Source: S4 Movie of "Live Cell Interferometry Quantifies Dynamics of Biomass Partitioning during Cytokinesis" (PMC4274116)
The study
The authors use live cell interferometry, which measures the phase shift of light passing through cells, to weigh the dry mass of single cultured cells and their daughters around division, and test how cytoskeletal drugs affect the sharing of mass.

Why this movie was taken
It is one of four example movies of individual divisions. It shows adherent mouse L-cell fibroblasts on a silicon slide at 37 °C; no drug is mentioned for this example. There is no fluorescent label. Colour is a map of the phase signal, which is proportional to dry mass per area (blue background low, red apparently high; no colour bar in the frames). Red lines are computer-drawn cell outlines from a watershed segmentation, not a stain. The cell or pair of interest is centred in the frame. Single panel; 20x objective, images nominally every 3 min. The printed clock runs from -781 to 454 min, with zero apparently set at the division of the centred cell. Scale bar 20 µm.

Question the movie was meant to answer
How is the mass of the centred cell shared between its two daughters, and does that share change over time?

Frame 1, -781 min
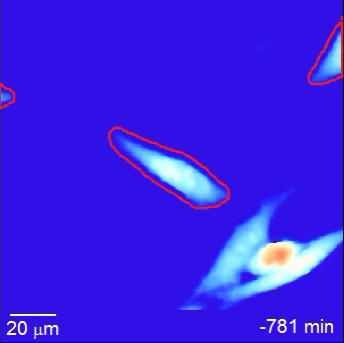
The centred L-cell is in interphase, spread and gripping the substrate about 13 hours before it will divide. It is a spindle roughly 55-60 µm long, drawn out along one axis as fibroblasts are when adhesions and actomyosin tension hold them flat. Its dry mass, mostly protein with nucleic acids and lipids, slows light in proportion to its amount, so the phase map shows material per area: densest midway along the cell, probably where the nucleus and surrounding cytoplasm make it thickest, and thinning toward both tips.

Such a cell normally accumulates mass by biosynthesis through interphase, then rounds up, segregates its chromosomes on a spindle, and pinches in two with an actomyosin ring. Where the ring forms decides how cytoplasm is shared, and the experiment asks how evenly that happens and whether the daughters' shares later drift. Given the time left, this cell may be in G1 or S phase, but phase alone cannot say.

Nearby, several fibroblasts touch or overlap. One is compact, with much more mass per area; it may be rounding for mitosis, poorly attached, or lying over a neighbour. Rounding piles the same mass into a smaller footprint, so higher density there need not mean a heavier cell.

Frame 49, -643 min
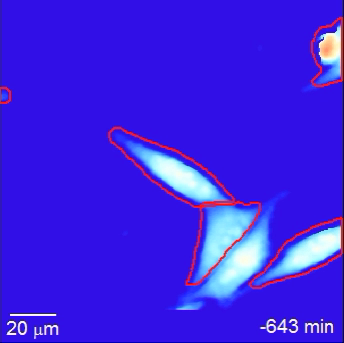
The centred fibroblast remains in interphase, still spindle-shaped and firmly attached, with no sign of mitotic rounding. Its middle carries slightly more mass per area than before, which fits slow biosynthetic growth, though narrowing could also concentrate existing material. Its lower end tapers toward the neighbouring fibroblast, which widens and moves to meet it, so by -643 min the two touch. The straight border there is the watershed's choice, so a little mass could be credited to the wrong cell.

The dense cell in the cluster stayed compact until at least -735 min, then flattened by -712 min into a spread cell beside its neighbour, probably as new adhesions and actin protrusion spread its cytoplasm over more substrate. I see no division there, which weakens the earlier suggestion of rounding for mitosis; late spreading, perhaps after a division before the movie, is possible.

At the upper right, a body turns compact and dense between -689 and -666 min, beside a thin process. This could be mitotic rounding or detachment, but it is cut off by the field edge.

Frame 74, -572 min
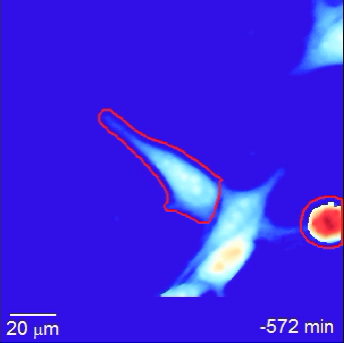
The centred fibroblast is still in interphase but has become polarised. Its far tip thins into a tail while the end facing the cluster broadens, putting out a small side protrusion by -583 min and a wide, thin edge by -572 min. Actin-driven protrusion is probably spreading this end while actomyosin tension draws out the rear. Its mass per area falls as it spreads, so this is redistribution and says nothing against growth.

The spindle cell at the right edge is still flat at -583 min, then round and far denser by -572 min. Rounding this fast fits mitotic entry, when fibroblasts dismantle adhesions and stiffen their cortex, though detachment is possible and no division is visible. A thin strand toward the cluster may be a retraction fibre or a neighbour's process.

The upper-right body respreads by about -609 min; whether it divided beyond the edge is unknown. In the cluster, one cell shortens and grows denser, probably by contracting or partly overlapping its neighbour.

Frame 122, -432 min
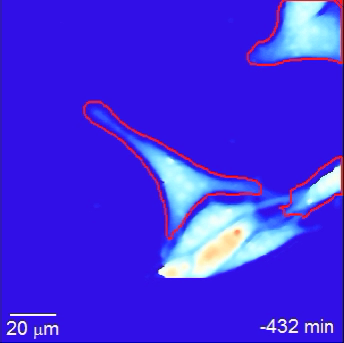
The round neighbour at the right edge was in mitosis, as suspected: a single round body at -560 min, it is two similar compact, dense bodies by -554 min, so the furrow cut it within about 6 min. By -537 min the nearer daughter has flattened against the cluster, and she becomes its new spindle cell as rebuilt adhesions and actin protrusion lower her mass per area. The other is probably the cell re-entering at that edge from -502 min.

The centred fibroblast stays in interphase, still exploring its surroundings. At the base of its tail it extends a side lobe by -525 min and loses it by -519 min, then sends a second, larger one from the same place at about -507 min, which is withdrawn by -479 min. Both were probably protrusions that failed to form lasting adhesions. Its broad front resolves into two corners, and by -432 min it has three arms, one reaching roughly 15-20 µm alongside the cluster. Actin protrusion at the corners and contractile tension along the concave sides between them would give this shape. Its summed phase is about 12% higher than at -572 min although it is flatter, which fits biosynthetic growth. Crowded neighbours make that arm's ownership, and hence a little of the measured mass, uncertain.

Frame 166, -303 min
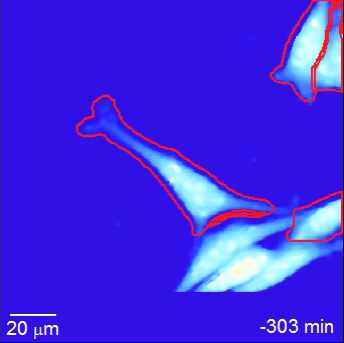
The centred fibroblast is still in interphase and appears to be reversing polarity: the thin tail is now its most protrusive end, so my front-rear assignment no longer holds. The tail tip fans out and narrows again more than once, at -409 min and at -349 min. By -303 min it has forked into two thin lobes about 12-13 µm from its earlier position, measured against fixed specks because the view follows the cell, and the cell body has shifted about 5 µm the same way. Renewed actin protrusion probably drives this.

At the opposite end, the arm beside the cluster reaches a neighbour around -349 min and then shortens, while the lower corner withdraws roughly 10 µm overall. Collisions between other fibroblasts often suppress protrusion at the contact and redirect movement. Contact inhibition is therefore plausible here, but spontaneous repolarisation would look similar.

The dense cluster cell loses mass per area by -349 min, probably by flattening or reduced overlap. A dense cell seen beside the upper-right cell from about -421 min elongates and thins; no division is visible there.

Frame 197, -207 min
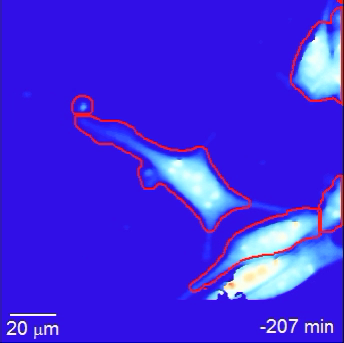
The centred fibroblast is separating from the cluster while staying in interphase, which supports the reversed polarity suggested earlier. Against fixed specks, its body shifts about 5 µm away from its neighbours and its long process advances roughly 6 µm. The arm beside the cluster loses about 14 µm or more of its thicker part, leaving thin strands there and at the lower corner, probably retraction fibres still held by adhesions as actomyosin pulls the rear in. The adjoining neighbour moves the other way, so the gap reflects both cells; contact repulsion is plausible but unproven.

The cell also probes sideways. On one flank a bump at -257 min grows into a slender protrusion, shrinks at -240 min and regrows by -222 min, then mostly withdraws by -207 min as a small lobe appears on the opposite flank. About 3.5 hours before division it shows no mitotic rounding; S or G2 is likely. Its summed phase rises only about 4% over this interval. The outline leaves out the thin strands, so the measured mass may be slightly low. A dense spot beside the tip appears in this frame only and is probably drifting debris.

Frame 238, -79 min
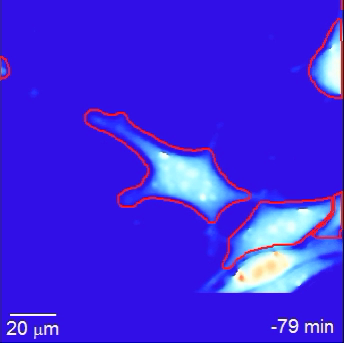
The centred fibroblast is still flat and protruding 79 min before division, so G2 is now likely and mitotic rounding has yet to begin. It exchanges one side arm for another. The flank lobe seen at -207 min is gone by -186 min, but a new one forms there by about -171 min and pulses in and out: long at -98 min, pulled back by -85 min, and at its longest, roughly 13 µm, at -79 min. This looks like repeated actin protrusion with adhesions that hold only partly. On the opposite flank, a slender protrusion regrows from about -201 min, shortens after -136 min and is drawn in by -117 min, leaving a thin strand that is probably a retraction fibre.

Against fixed specks, the body moves about 4-5 µm further from the cluster while the long process's tip barely advances. The two corners nearest the cluster retract 3-5 µm. The strand toward the neighbour is continuous until at least -145 min but only a remnant by -123 min, as if it had detached under tension; the neighbour broadens at the same time.

The cell is also growing. Its summed phase rises about 13% from -207 min while its footprint gains only about 6%, so mass per area increases slightly, as biosynthesis before division would predict.

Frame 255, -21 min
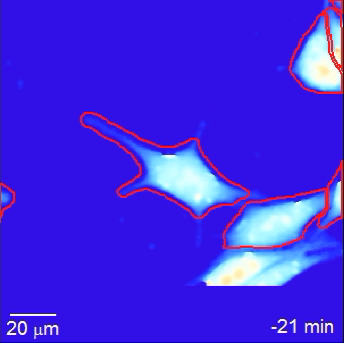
The centred fibroblast is still flat 21 min before its assigned division, so it is in late G2 or prophase. Chromosome condensation would be invisible here. The right-edge neighbour went from flat at -583 min to two bodies at -554 min, so this cell's rounding should be similarly abrupt.

Meanwhile the cell pulls in its exploratory arms. Against fixed specks, the long process narrows and its tip retreats about 5 µm. The flank protrusion, which had been pulsing, thins and shortens about 6 µm. The body drifts roughly 3-5 µm back toward the cluster, and its near corner advances about 7 µm. Adhesion loss before mitosis could begin this way, but ordinary repolarisation fits equally well, since that corner is extending. Summed phase keeps rising, by about 5%.

The adjoining neighbour spreads a thin edge that touches this corner from -69 min, parts briefly around -57 min, and touches again until about -34 min, before a narrow gap reopens. Repeated contact did not repel the centred cell outright, which weakens the contact-repulsion idea.

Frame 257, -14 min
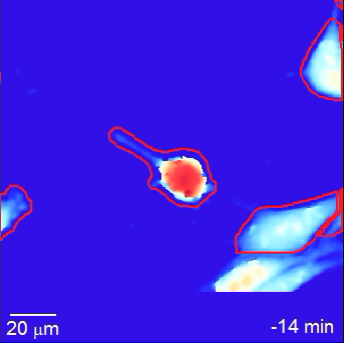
The centred fibroblast has entered mitosis, and its rounding is as abrupt as its neighbour's. Within about 7 min the spread body becomes a compact mass roughly 20 µm across, with far higher dry mass per area. Biosynthesis could not add that much so quickly, so this is the same material piled higher, probably as CDK1 activity dismantles adhesions and actomyosin tension with osmotic swelling rounds the cell.

The corner facing the cluster yields first, pulling in about 10 µm by -18 min and as much again by -14 min. The long process and flank protrusion hold until -18 min, then retract about 7 and 9 µm. The body ends up nearer the long process, the last substantial anchor, so release was uneven. Thin strands linger at -18 min and mostly fade; one remains beside the neighbour and may belong to it.

The cell is probably in prometaphase or metaphase, though phase shows neither spindle nor chromosomes, and no furrow has formed. The jagged rim suggests steep phase edges, where mass readings are less reliable.

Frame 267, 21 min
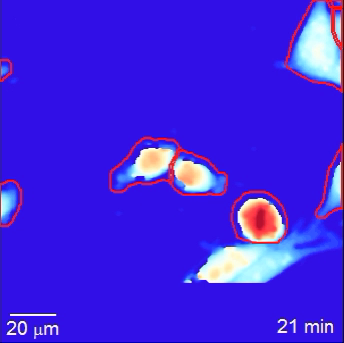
The centred fibroblast has divided, and both daughters are already re-entering interphase shape. The mother finishes rounding by -7 min, her long process shortens through -4 min, and by 4 min a furrow has split her into two similar compact bodies. They line up roughly along that process's direction; in other adherent cells, retraction fibres guide spindle orientation, so the last anchor may have set the axis. The actomyosin ring probably drove this cleavage, but abscission cannot be seen. The daughters stay round to 14 min, then by 21 min lose mass per area and extend thin protrusions away from each other. The daughter nearer the former process looks less dense from 11 min, but it may just be flatter, so density alone cannot give the mass shares.

The adjoining neighbour condenses slightly at 4 min and is round by 11 min, probably entering mitosis. Its dense central bar at 21 min could be a metaphase plate, so my claim that phase cannot show chromosomes was too firm.

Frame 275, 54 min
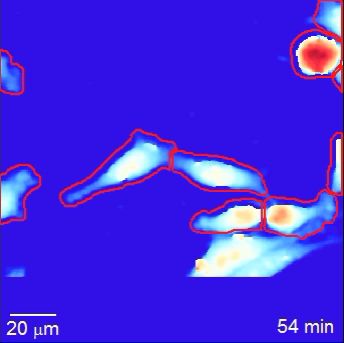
The two daughters are rebuilding interphase adhesions and spreading fast, each elongating away from her sister while their inner ends stay linked by thin material. By 36 min each is about 40-45 µm long, up from roughly 26-32 µm at 21 min; afterwards only the daughter near the former process clearly lengthens, and by 50 min she also forms a side corner. Actin protrusion probably drives this, perhaps with a midbody still tethering the pair. Their peak mass per area falls to similar levels, so flattening probably explains the earlier density difference. Summed over each outline, the daughter near the former process holds about 51-52% of the pair's phase, and together they match the rounded mother within a few percent, so the split is close to even.

The neighbour confirms the metaphase reading: by 25 min her dense bar is gone, the cell has elongated, and dense spots lie toward opposite ends, fitting anaphase. She is two bodies by 28 min, and both flatten outward by 50 min. The nearer centred daughter stops advancing about where she meets them, and border mass there may be misassigned.

The upper-right fibroblast is flat at 28 min, compact by 36 min and stays round, probably in mitosis.

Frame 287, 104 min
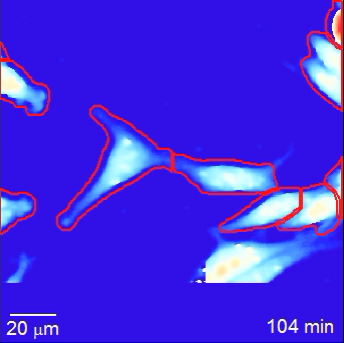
The daughter near the former process is repolarising into a three-armed fibroblast, while a thin link still joins her to her sister. Her side corner broadens into a fan by 69-81 min, then narrows to an arm from 89 min, ending about 20 µm further out against fixed specks. Actin protrusion followed by contraction along the concave sides would explain this. The daughters' dense centres move from about 38 to 48 µm apart, and the first daughter's end of the link thins, as if both pull on a persistent bridge; abscission remains unresolved.

The other daughter's outer end becomes blunt and barely advances, although a thin strand reappears there from 69 min. The neighbour's daughters flatten and shift 13-15 µm away, yet she does not follow, so contact alone may not explain her stall.

Both centred daughters lose mass per area, the three-armed one most, but their summed phase holds steady or rises slightly, so this is spreading and not loss. The first daughter's share stays near 52%.

The upper-right fibroblast was indeed mitotic: she is two bodies by 62 min, and these flatten from 81 min.

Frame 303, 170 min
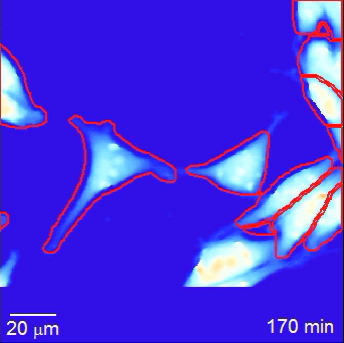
The daughters are pulling their last link thin, and each is now moving independently. Their outlines separate by 149 min, and by 158 min a gap of about 10 µm holds only faint material. By 170 min a lobe from the daughter near the former process narrows this to about 5 µm. Abscission has probably occurred or is near, but a faint thread remains; in other mammalian cells it often takes an hour or more after furrowing.

The other daughter ends her stall. Against fixed specks, her body moves roughly 12 µm away from her sister, narrowing behind and fanning into a triangle. Her free corner advances about 18 µm along the thin strand, while the corner touching the neighbour's daughter barely moves. Actin protrusion therefore seems redirected away from contact, reviving contact inhibition.

The first daughter stays nearly in place, lengthening her long arm about 7-9 µm and forking her upper one. She covers about 1.7 times her sister's area at about 60% of the mean density, so the two nearly cancel: with the outlines apart, she holds about 52.4% of the pair's phase. Both sisters together gain about 5% since 104 min, so both are growing.

At the upper right another fibroblast, dense at 104 min, is two compact bodies by 129 min that flatten by 170 min.

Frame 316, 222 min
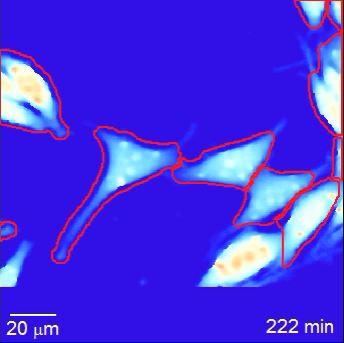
The daughters stop pulling apart, and the outer one turns back to meet her sister. Their gap first widens to about 16-19 µm by 194 min, still spanned by a faint thread. By 206 min her inner end has refilled it as a broad process, probably by actin protrusion along the thread. A persistent bridge or adhesive track could guide this, so abscission stays unresolved.

Against fixed specks, her body moves about 9 µm toward her sister while her free outer corner stays put. The neighbour's daughter spreads and keeps contact. Her return fits turning away from that neighbour, but she meets her sister without recoiling, so contact inhibition explains only part of her behaviour, and my picture of steady separation was premature.

The first daughter shifts about 5 µm toward her sister, broadening her inner end. Her upper corner withdraws roughly 9 µm, leaving a thin strand, probably a retraction fibre.

The first daughter remains larger and thinner on average. Her share slips from about 52.4% to 51% as contact returns, because the outer daughter's outline gains about 5% of phase in one step. That is too sudden for growth; it is more likely that thin material once left outside the outlines is now counted, or that the watershed border moved.

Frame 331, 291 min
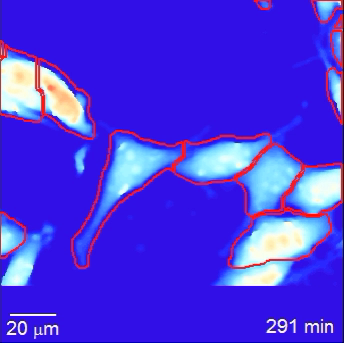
The outer daughter keeps moving back toward her sister, now bringing her cell body along behind the process that led. Against fixed specks, her body shifts roughly 10 µm inward while her free outer corner withdraws about 8 µm, leaving a longer thin strand. This is probably a retraction fibre, drawn out as actomyosin tension pulls in her rear. She changes from a triangle to a spindle, mostly by 265 min.

The neighbour's daughter follows into the vacated space, and their contact lengthens from about 12 to 23 µm. Neither recoils, so contact inhibition looks weak here, though retreat from a crowded side could still contribute.

The first daughter gives way slightly: her body moves roughly 5-7 µm in the same direction, while her outer corner stays nearly fixed. Pushing, independent migration or relaxed tension could explain this.

The sisters stay in contact throughout, so abscission cannot be judged. Their combined phase rises about 4%, so growth continues. The first daughter's share returns to about 52%, but a change of this size between touching cells could come from the shared border alone.

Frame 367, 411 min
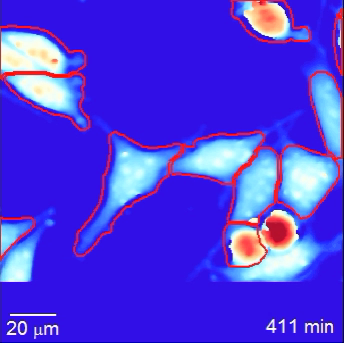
The centred sisters have settled into a stable interphase pair, neither migrating apart nor rounding. They stay in contact, and the first daughter keeps her long arm, though its thicker part draws back about 9 µm by 329 min and pushes out again by 392 min, ending about 3 µm short of where it began. Her inner flank pushes out small lobes around 329 and 368 min that do not persist, probably actin protrusions that failed to gain lasting adhesion. Both cells are growing: their summed phase rises about 7-8% since 291 min, similarly in each, and mass per area edges up because they no longer spread. The first daughter's share stays near 52%. Abscission still cannot be judged.

The dense fibroblast beneath the neighbour's daughters divides. She is still flat at 372 min, rounding and far denser by 375-378 min, and two compact bodies by 403 min, centred on the site where she rounded. This repeats the fast rounding and cleavage seen in the other cells. One daughter looks much denser, but incomplete rounding or phase errors at steep, jagged edges could explain this without unequal mass.

The watershed briefly merges the neighbour's two daughters despite a visible cleft, as at 372 min, a reminder that apparent mass shifts between touching cells can be artificial.

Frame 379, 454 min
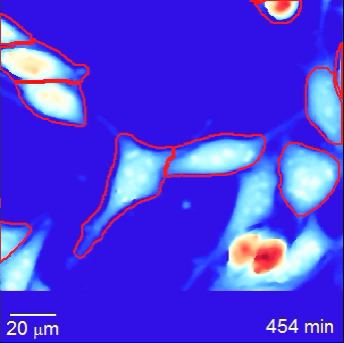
The centred sisters end the movie still joined edge to edge as flat interphase cells, 7.5 hours after division. The outer daughter tightens into a smoother spindle: her corner against the neighbour's daughter pulls in, and by 447 min that broad contact has reduced to thin material. Detachment and actomyosin tension would explain this. The first daughter's long arm narrows. Against fixed specks its thicker part reaches out to about 425 min, draws back roughly 10 µm by 443 min and regains most of that by 454 min, so it still pulses with no net retreat. Both sisters keep growing slowly, and the first daughter's share remains near 52%, so no drift between them is evident.

The fibroblast at the top withdraws her processes and is round and denser by 425 min, probably entering mitosis, before leaving the field.

The two newly divided bodies beneath the neighbour's daughters stay compact from 403 min to the end, spreading later than the centred pair did, perhaps because neighbours crowd them. Their density difference persists, which makes transient incomplete rounding less likely, but abrupt notches point to phase errors, so unequal mass remains unproven.

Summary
An adherent fibroblast grows, loosens its grip to divide, and shares its cytoplasm where the furrow forms. The phase map shows dry mass per area, so shape changes alter it strongly, but phase summed over each outline follows growth. From -781 to -21 min the centred cell stayed flat in interphase, protruding, retracting and apparently reversing polarity around -303 min, while its summed phase rose about 1.7-fold, roughly 4% per hour. It rounded mostly between -21 and -14 min with its summed phase changing only about 3%, so existing mass was concentrated, probably by adhesion loss and cortical tension.

A furrow had produced two compact daughters by 4 min, probably through an actomyosin ring. They began spreading by 21 min and pulled apart until only a faint thread spanned their gap at 158-194 min. The outer daughter then turned back, and from 206 min the sisters stayed in contact, flat and in interphase, to 454 min. Both kept growing at about 4-5% per hour. Neighbours repeated the rounding, cleavage and usually quick respreading.

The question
The mother shared her mass almost equally, with a small, lasting excess in the daughter near her former long process. That daughter held about 51.6% of the pair's phase at 25-60 min and 52.4% at 149-203 min, when the outlines were apart. After contact returned her share ranged from about 51 to 53%, ending near 52%. The rise of about one percentage point before contact is small enough that border placement, or thin material left outside the outlines, could produce it, so the movie shows little real drift. Read the same way, the study's symmetric example gives about 51% and its asymmetric one about 55-56%. By eye the split is easy to misjudge: at 170 min the three-armed daughter covers about 1.7 times her sister's area at about 60% of her mean density. These values assume an even colour scale, which the near-constant total through rounding and division supports. At 7-18 min the shares read 49-50%, but the pair's total dips several percent, so the compact stage is least reliable and an initially even split cannot be separated from phase error at steep edges.

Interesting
First, the mother's long process was her last substantial anchor at -14 min, and she divided within a few degrees of its direction. In other cells, edge retraction during rounding correlates with the spindle axis [PMC4910015], so retraction fibres may have oriented her spindle. My confidence is low with one cell; dividing cells on micropatterned adhesive lines, or severing the process by laser before metaphase, would test it.

Second, the outer daughter returned across the faint thread to her sister. An uncut midbody bridge, adhesive residue or chance could explain this. The return is clear, its cause is not. Imaging tubulin and a membrane dye, then laser-cutting the thread, would show whether a bridge persists and guides her.

Third, the centred cell, the adjoining neighbour and the upper-right fibroblast became two bodies by 4, 28 and 62 min, and another upper-right cell by 129 min. In other lineages cell-cycle durations correlate out to second cousins [PMC7018508], so they might share recent ancestry; coincidence is equally plausible. Longer lineage tracking with a FUCCI cell-cycle reporter, comparing related and unrelated neighbours, would decide.

